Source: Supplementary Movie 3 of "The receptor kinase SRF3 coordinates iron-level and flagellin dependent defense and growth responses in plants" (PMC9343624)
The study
The authors work on Arabidopsis thaliana seedling roots and ask how roots respond to the iron level around them, and what the receptor kinase SRF3 does in this. They follow root growth and fluorescent reporters after moving seedlings to new medium.

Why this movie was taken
It is a control line for time-lapse films of SRF3 reporters. Five-day-old seedlings grown on iron-sufficient medium carry pUBQ10::H2B-mSCARLET, a red fluorescent histone (shown in grey) that marks nuclei, driven by the UBIQUITIN10 promoter. They were moved to a chamber with iron-sufficient or low-iron medium; the transfer took about 45–60 s. Left: +Fe (this label is missing in the first frame). Right: –Fe, low iron without added ferrozine, an iron chelator. Spinning disk confocal z-stacks, stitched from several fields, so horizontal seams are visible. One frame every 10 min; the printed clock runs from 0 to 230 min. No scale bar.

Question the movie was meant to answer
How do the brightness of this control marker and the root itself behave over about 4 h in each medium?

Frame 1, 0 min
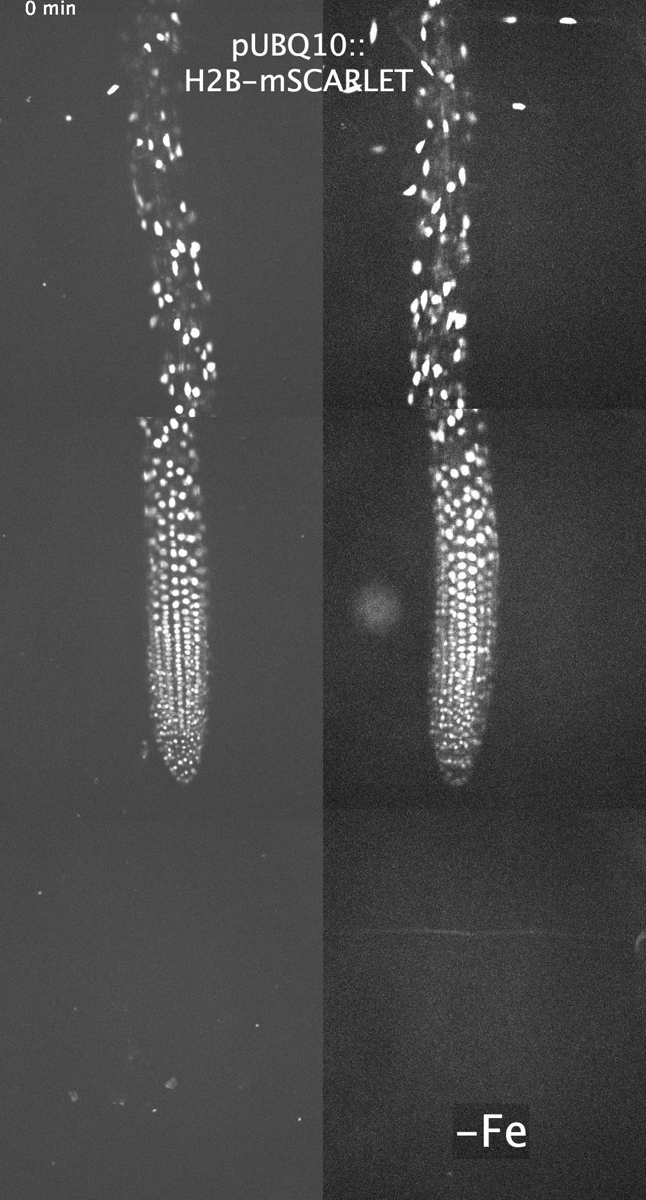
Each root is a growing axis fed from its tip. Stem cells and their daughters divide in the meristem behind the root cap, then leave the cell cycle, elongate and differentiate, and elongation pushes the tip forward. H2B-mSCARLET is built into chromatin, so it shows this sequence nucleus by nucleus. Small nuclei sit close together in files in the meristem, then become larger and more widely spaced shootward as cells expand, probably helped by endoreduplication, which is known in Arabidopsis roots. In the mature part many nuclei are spindle-shaped, and a few bright ones lie well outside the axis, probably in root hairs, where the nucleus moves into the hair.

The experiment asks whether low iron changes growth or this control marker. UBIQUITIN10 is broadly active and histones generally turn over slowly, so a specific iron response should not show here, whereas general damage, bleaching or focus loss might.

Just after transfer, both roots have intact, ordered files and continuous labelling from cap to mature tissue, with tips at nearly the same level. Nothing yet separates +Fe from –Fe biologically. Background and contrast differ between them, so each root's brightness is best compared with its own start.

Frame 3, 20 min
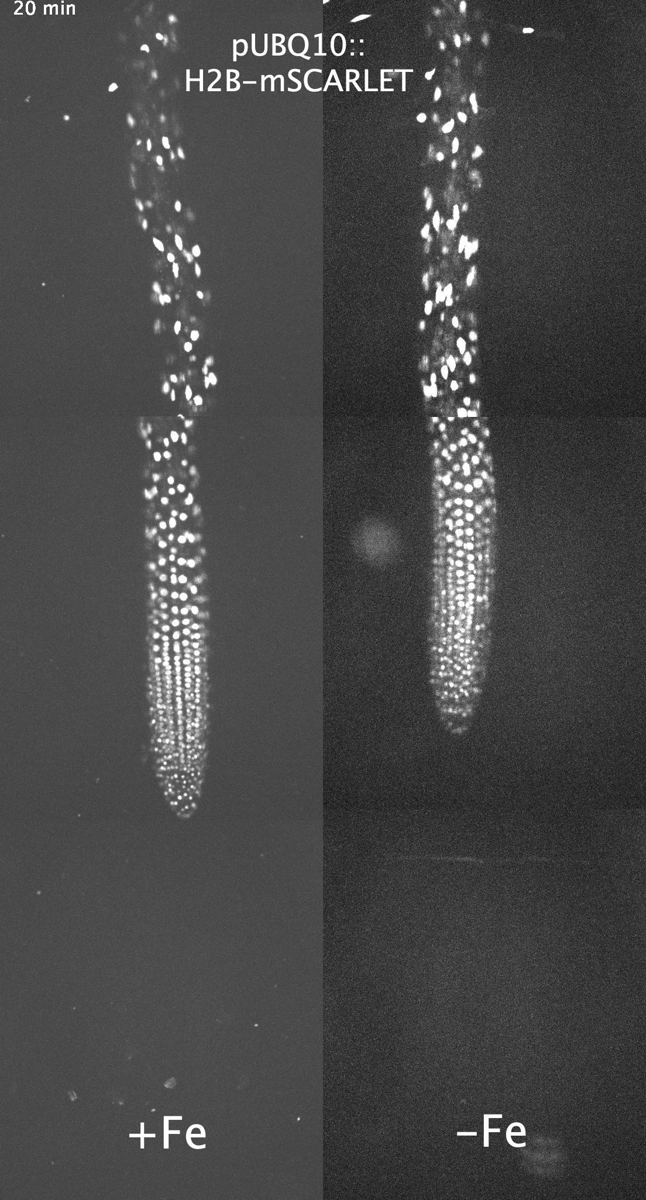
The +Fe root is elongating fast. Its mature nuclei hardly move, while the meristem and cap are carried forward together by similar amounts in both 10-min steps. The growth therefore comes from cells expanding between these regions, where nuclei are spreading apart. Turgor stretching loosened walls probably drives it, since division adds little length over 20 min.

The –Fe root seems to retreat during the first 10 min, but it has not shrunk: its mature nuclei and nearby marks in the medium shift shootward with it, so the whole sample or field moved. Measured against the blurred mark in its own field, the tip still advances, by roughly half as much as in +Fe if both are shown at the same scale. Measured across the seam, against its own mature nuclei, the figure is nearer seven-tenths. Low iron may already be slowing expansion, but handling or differences between two single roots could explain it too.

H2B-mSCARLET stays nuclear and similarly bright in each root, with files intact, so there is no sign of general damage or marker loss.

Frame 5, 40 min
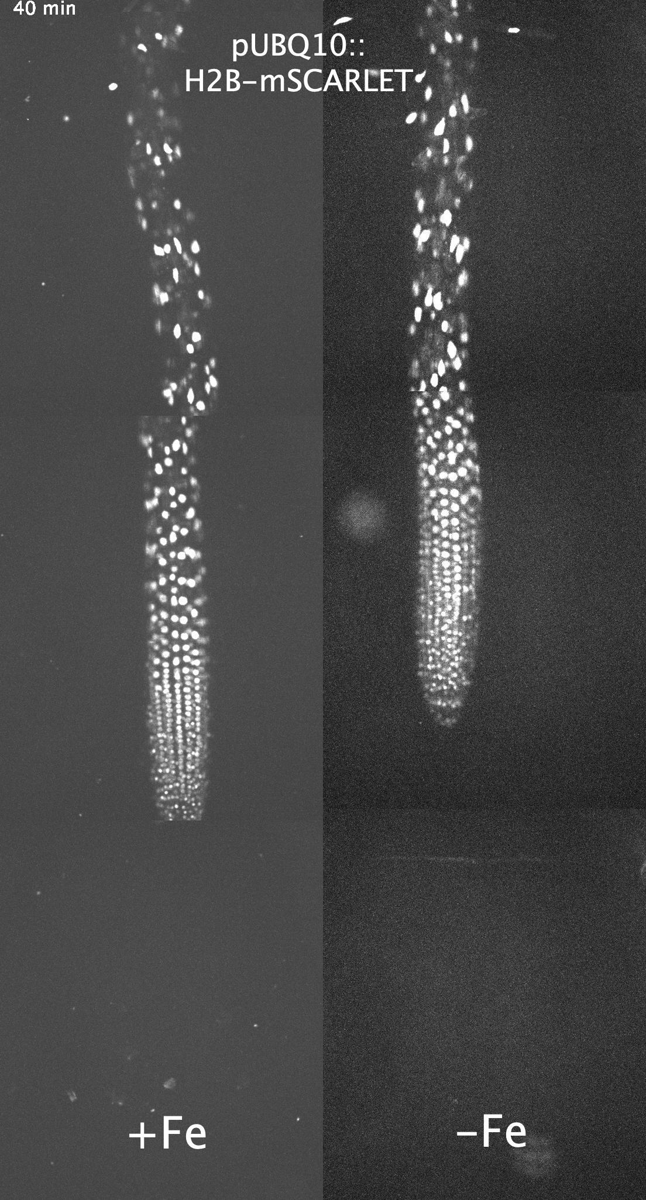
Both roots are still elongating, but +Fe is beginning to slow. Its mature nuclei stay almost still while the nuclei below them move tipward, so expanding cells are again pushing the meristem ahead. The packed files now advance about 15% less per step than in the first 20 min, and less in the second step than in the first. Cell expansion is therefore easing even with iron supplied; a response to transfer or imaging could explain it, but nothing here reports the cause. The cap has not collapsed or lost H2B-mSCARLET: the root ends abruptly at its full meristem width because the tip has grown across a field seam and is not captured beyond it.

In –Fe the tip seems to jump back by 30 min, but only the field containing the meristem was re-aligned, together with a blurred mark in the medium, while the mature nuclei above kept their level. Relative to that mark, the tip advances by similar amounts in both 10-min steps, nearly three-fifths of the +Fe distance if scales match. Low iron has not stopped expansion, and no progressive slowing is visible in this root.

Nuclear labelling and file order persist in both roots, which argues against general damage.

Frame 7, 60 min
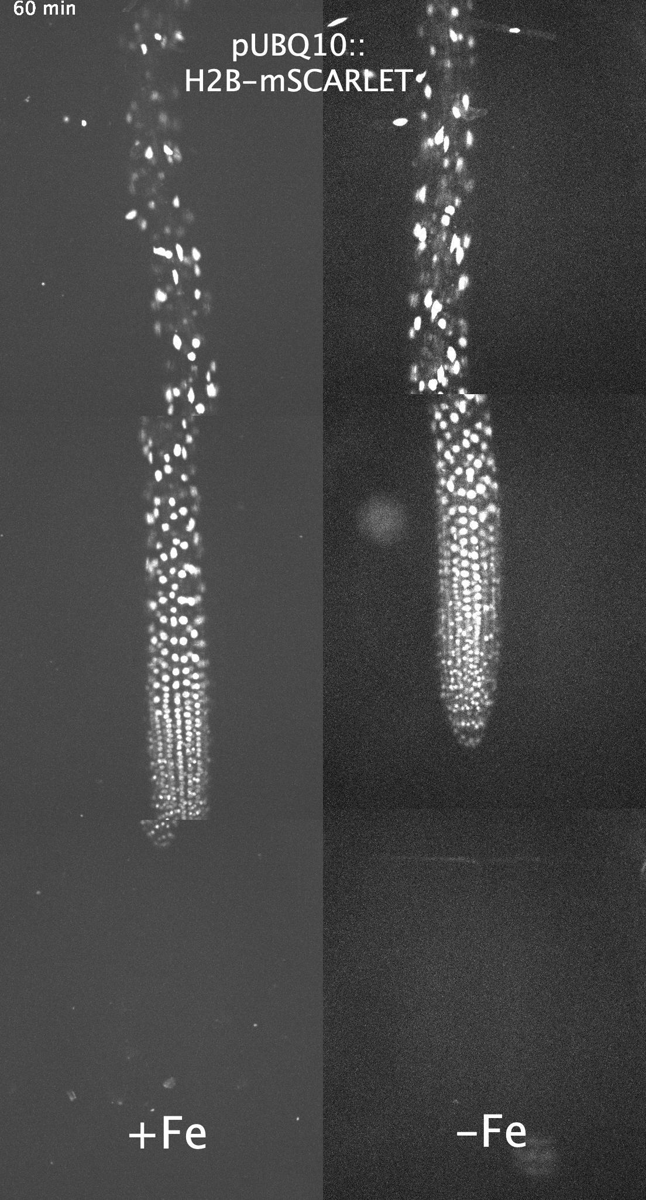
Both roots keep elongating, and +Fe shows where its expansion happens. Nuclei above the meristem advance only slightly, whereas the packed meristem files move about three times as far, so the cells between are lengthening. The packed files nevertheless advance more slowly than before, at about three-quarters of their speed in the first 20 min. The +Fe cap, with its nuclei labelled, now appears in the next field, confirming that it was never lost; its sideways step is a stitching offset, not a bend.

The –Fe root's sideways shift is shared by the blurred mark in the medium, so it is no gravitropic turn. Relative to that mark, its tip advances at an almost unchanged rate, now roughly two-thirds of the +Fe distance if scales match. The gap is narrowing because +Fe slows, not because –Fe speeds up. Low iron may limit expansion modestly, but one root each cannot show it.

Beside the mature tissue, a few bright nuclei change position while neighbours stay put, including one moving away from the –Fe axis. These are probably root-hair nuclei, which in other work move by an actin-dependent mechanism (PMC13596882). H2B-mSCARLET shows no clear dimming in the –Fe root, and only a slight one in mature +Fe tissue.

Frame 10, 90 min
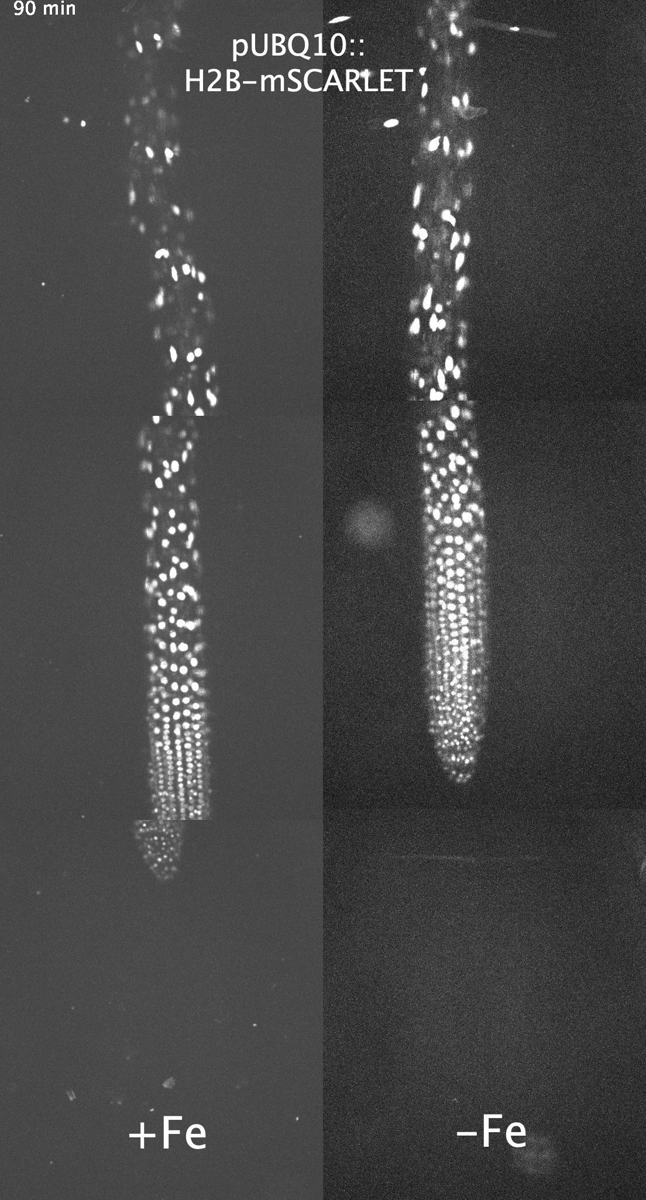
Over this half hour the two roots come to elongate at nearly the same rate, because +Fe keeps slowing while –Fe quickens a little. Each +Fe step is shorter than the last, so that its tip ends the interval at little more than half its speed just after transfer. Measured against the blurred mark in its medium, the –Fe tip covers nearly as much ground as +Fe over the half hour, and slightly more in the last step, if scales match. The earlier gap therefore reflected a fast +Fe root as much as a slow –Fe one. Wall yielding or turgor may be settling after transfer, but the marker reports neither.

In +Fe, nuclei just above the meristem move least, those in its upper files move further, and the cap moves furthest. Cells are therefore lengthening along this stretch, their small extensions adding up toward the tip.

The probable root-hair nucleus beside mature –Fe tissue moves further outward while its neighbours hold position, so active nuclear transport apparently continues. H2B-mSCARLET remains nuclear in both roots, giving no sign of general damage.

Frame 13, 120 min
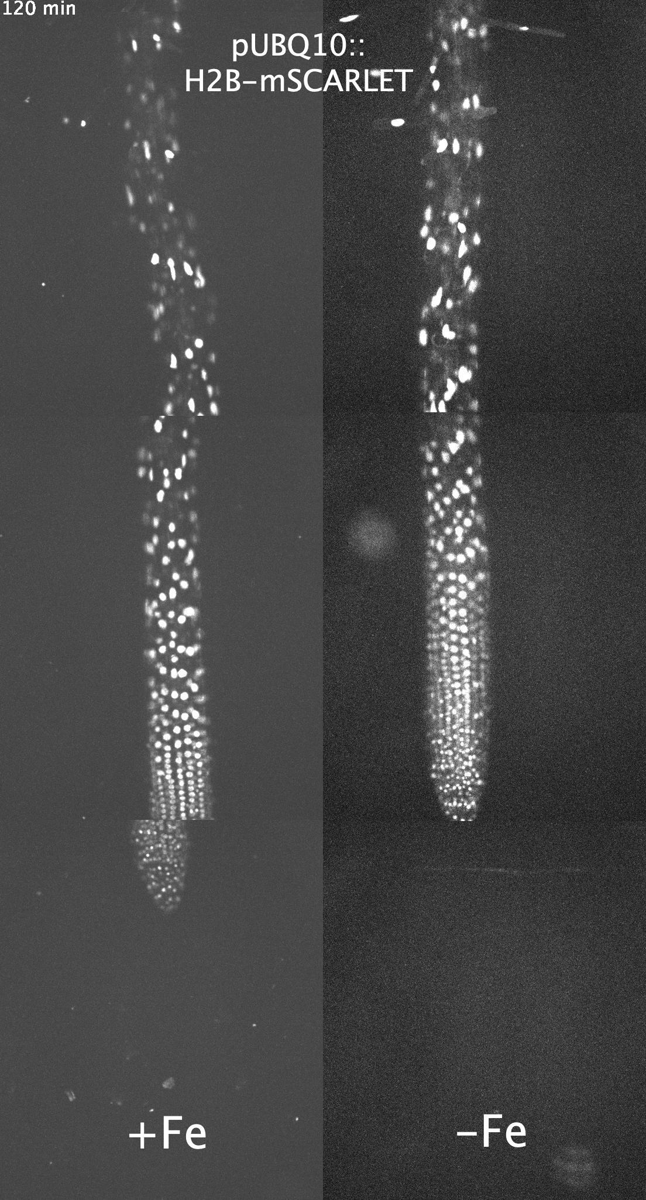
Both roots keep elongating, and –Fe now shows the growth mechanism seen earlier in +Fe. Relative to the blurred mark in its medium, the packed –Fe files advance almost as one, while nuclei further shootward move progressively less. The crowded nuclei just above the meristem are spreading apart, so cells leaving it are expanding and pushing it ahead. Low iron has not shut down this elongation zone after two hours.

The +Fe root has stopped slowing: its tip advances in nearly equal 10-min steps, at little more than half its starting speed. The lower –Fe meristem advances at least as far over the same half hour, if scales match, so –Fe shows no lag now. Its cap has just reached a field seam, where its end looks cut off; the blunt outline is no sign of cap damage.

The –Fe meristem becomes slightly hazier and its mature nuclei slightly dimmer, while labelling remains nuclear; a small change of depth or bleaching is more likely than loss of one cell type. The probable root-hair nucleus beside –Fe shows little further outward movement.

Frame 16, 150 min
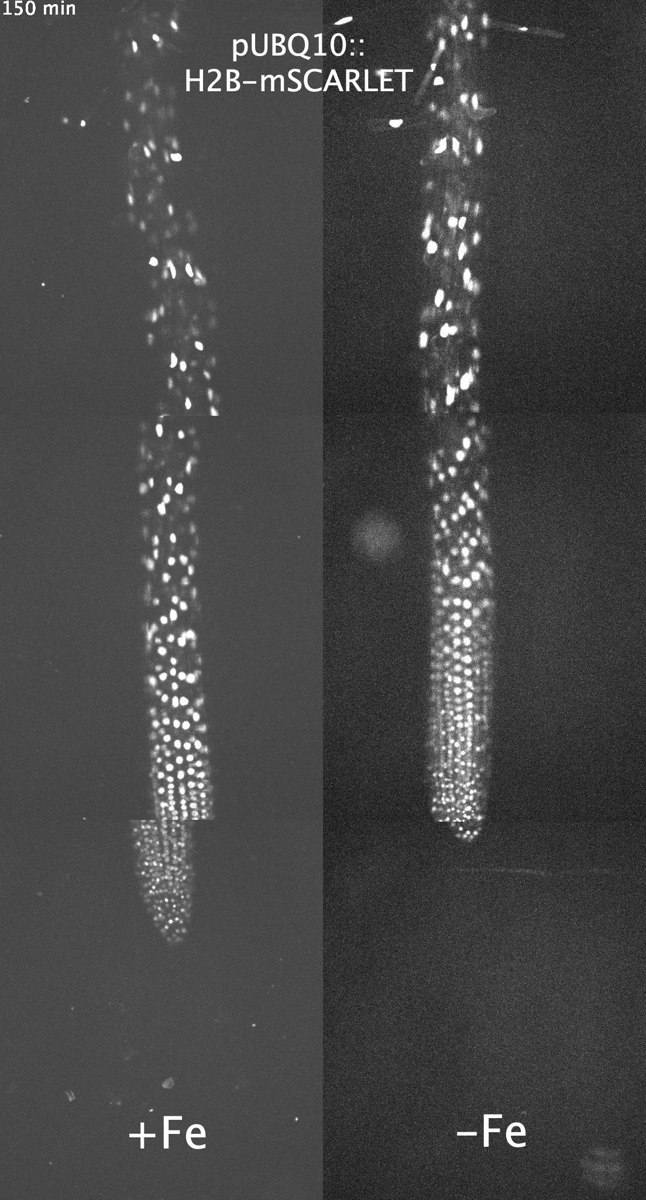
Both roots keep elongating at a steady pace, and –Fe now shows expansion building up cell by cell. Relative to the blurred mark in its medium, the front of the packed –Fe meristem advances by nearly equal amounts in all three 10-min steps, while a bright nucleus well shootward of it moves only about a quarter as far as the lower meristem. The stretch between them lengthens by roughly a tenth in half an hour, so cells leaving the meristem are still yielding to turgor after 2.5 h on low iron.

The –Fe cap reappears in the next field with labelled nuclei, confirming that its blunt end was a seam effect. The lower –Fe meristem, which moves with the tip, advances as far as the +Fe tip if scales match, so this root shows no slowing against +Fe. The +Fe steps lengthen very slightly.

Faint tubes now show more clearly around bright nuclei beside mature –Fe tissue, strengthening the root-hair interpretation. One tube reaches slightly further from the root than before, which suggests tip growth, although clearer focus may contribute. H2B-mSCARLET remains nuclear, with the –Fe meristem a little fainter.

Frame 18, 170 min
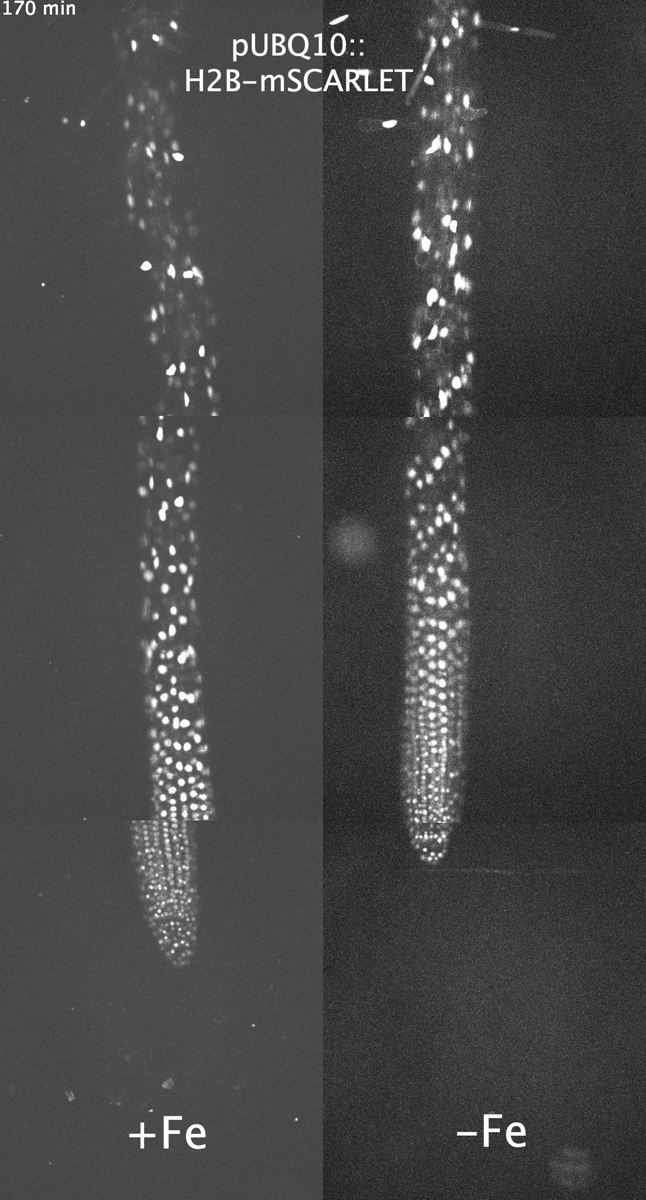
Both roots keep elongating, and +Fe now shows where most of its expansion happens. Nuclei in the upper part of the expanding stretch advance only about a fifth as far as the tip, those midway about half as far, and those just above the packed meristem nearly the full distance. Most lengthening is therefore confined to a short elongation zone, which stretches by roughly a tenth in 20 min, while the meristem below is largely carried along. Such speed fits turgor-driven wall yielding, since division alone adds little length.

The –Fe tip, measured against a fixed line in the medium of its own field, advances about nine-tenths as far as the +Fe tip if scales match, so the two rates remain close. Its sideways shift is shared by the medium marks, so it is no turn.

H2B-mSCARLET stays nuclear in both roots, and the probable root-hair nuclei hold position relative to the –Fe root.

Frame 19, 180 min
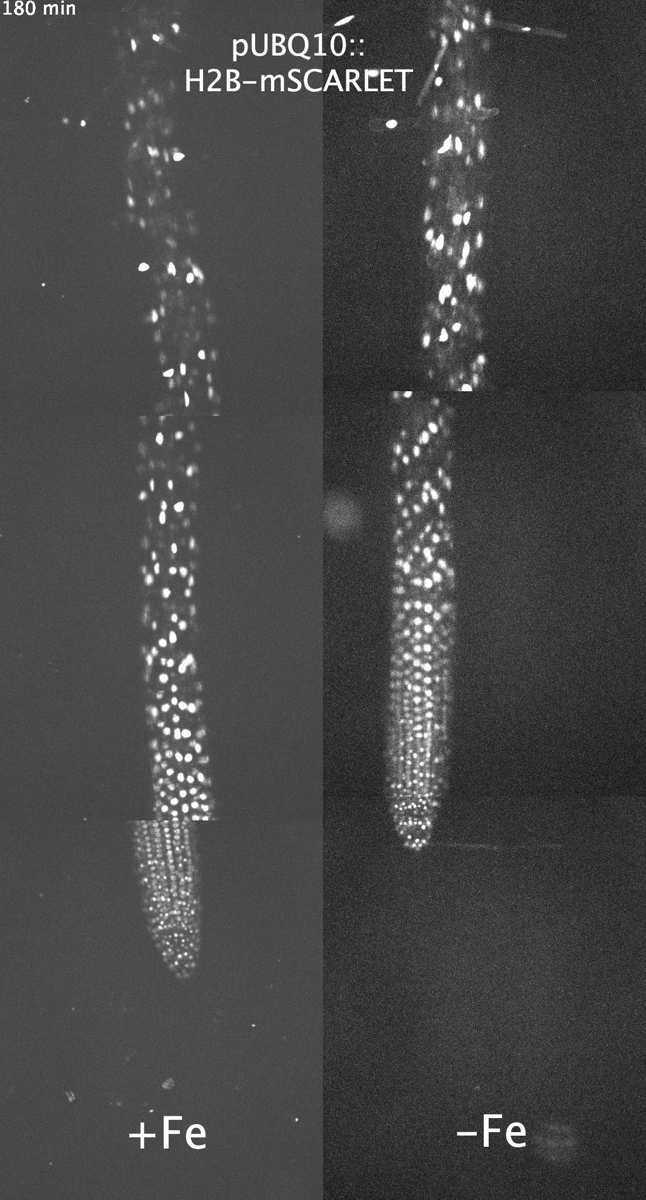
Both roots keep elongating at matching speed after three hours. The –Fe tip appears to retreat, but the fixed line and other medium marks in its field shift with it. Relative to that line the tip advances about as far as the +Fe tip, if scales match, and has just grown past the line. Low iron shows no slowing here.

In –Fe, tip movement again accumulates along the growth axis. Relative to the blurred mark, nuclei well above the packed files advance about a quarter of the tip distance or less, those where the files begin about half, and those further down roughly four-fifths. The upper files therefore lengthen too: cells there are probably starting to expand as they leave division. The +Fe root repeats its shootward-to-tipward gradient.

One bright –Fe root-hair nucleus moves outward within its tube while its neighbours hold position, suggesting that transport continues. H2B-mSCARLET stays nuclear, though the –Fe meristem is fainter than an hour earlier, probably through depth, bleaching or its position near a field edge.

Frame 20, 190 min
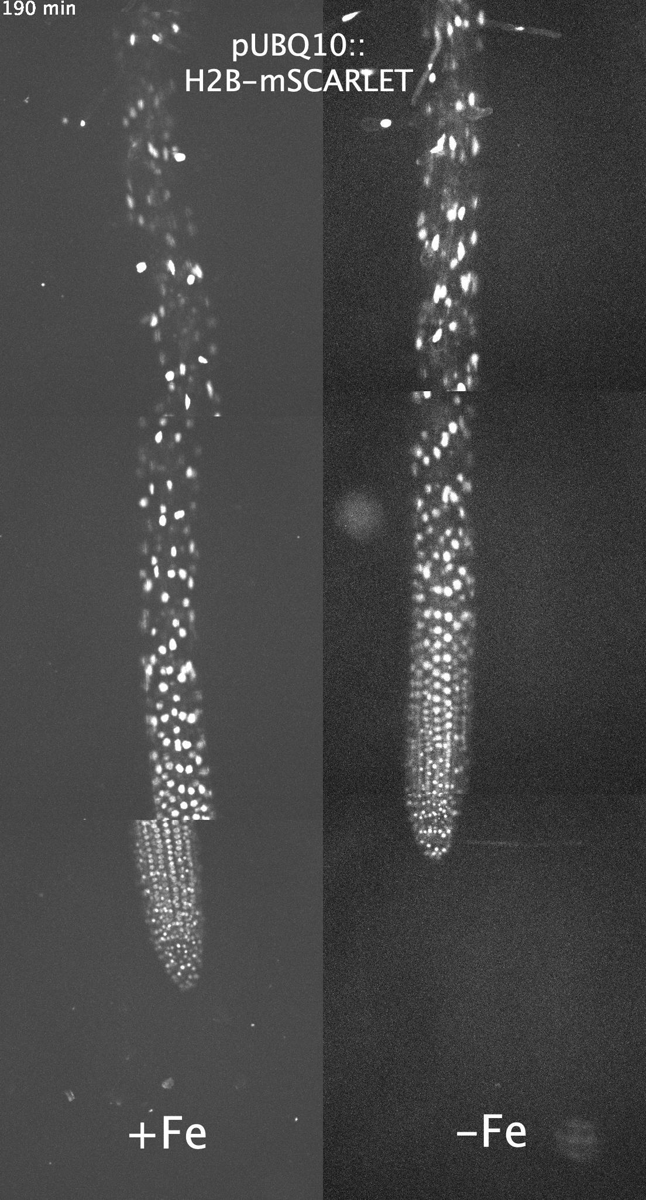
Both roots go on elongating at nearly the same rate after more than three hours. Against the fixed line in its medium, the –Fe tip advances about as far as the +Fe tip if scales match. Its sideways step is shared by the medium marks, so the root is not turning. Low iron still causes no visible slowing in this root.

In +Fe, nuclei high in the expanding stretch move about a quarter of the tip distance, those midway about three-quarters, and those just above the packed files almost the full distance. Cells between are therefore still lengthening, fitting continued turgor-driven wall yielding. The –Fe root shows the same tipward increase, including within its upper files.

A bright nucleus beside mature –Fe tissue shifts toward the axis while its neighbours hold position relative to the root. If it lies in a root hair, its transport may run both ways, though hair growth is not visible. H2B-mSCARLET remains nuclear, without clear dimming.

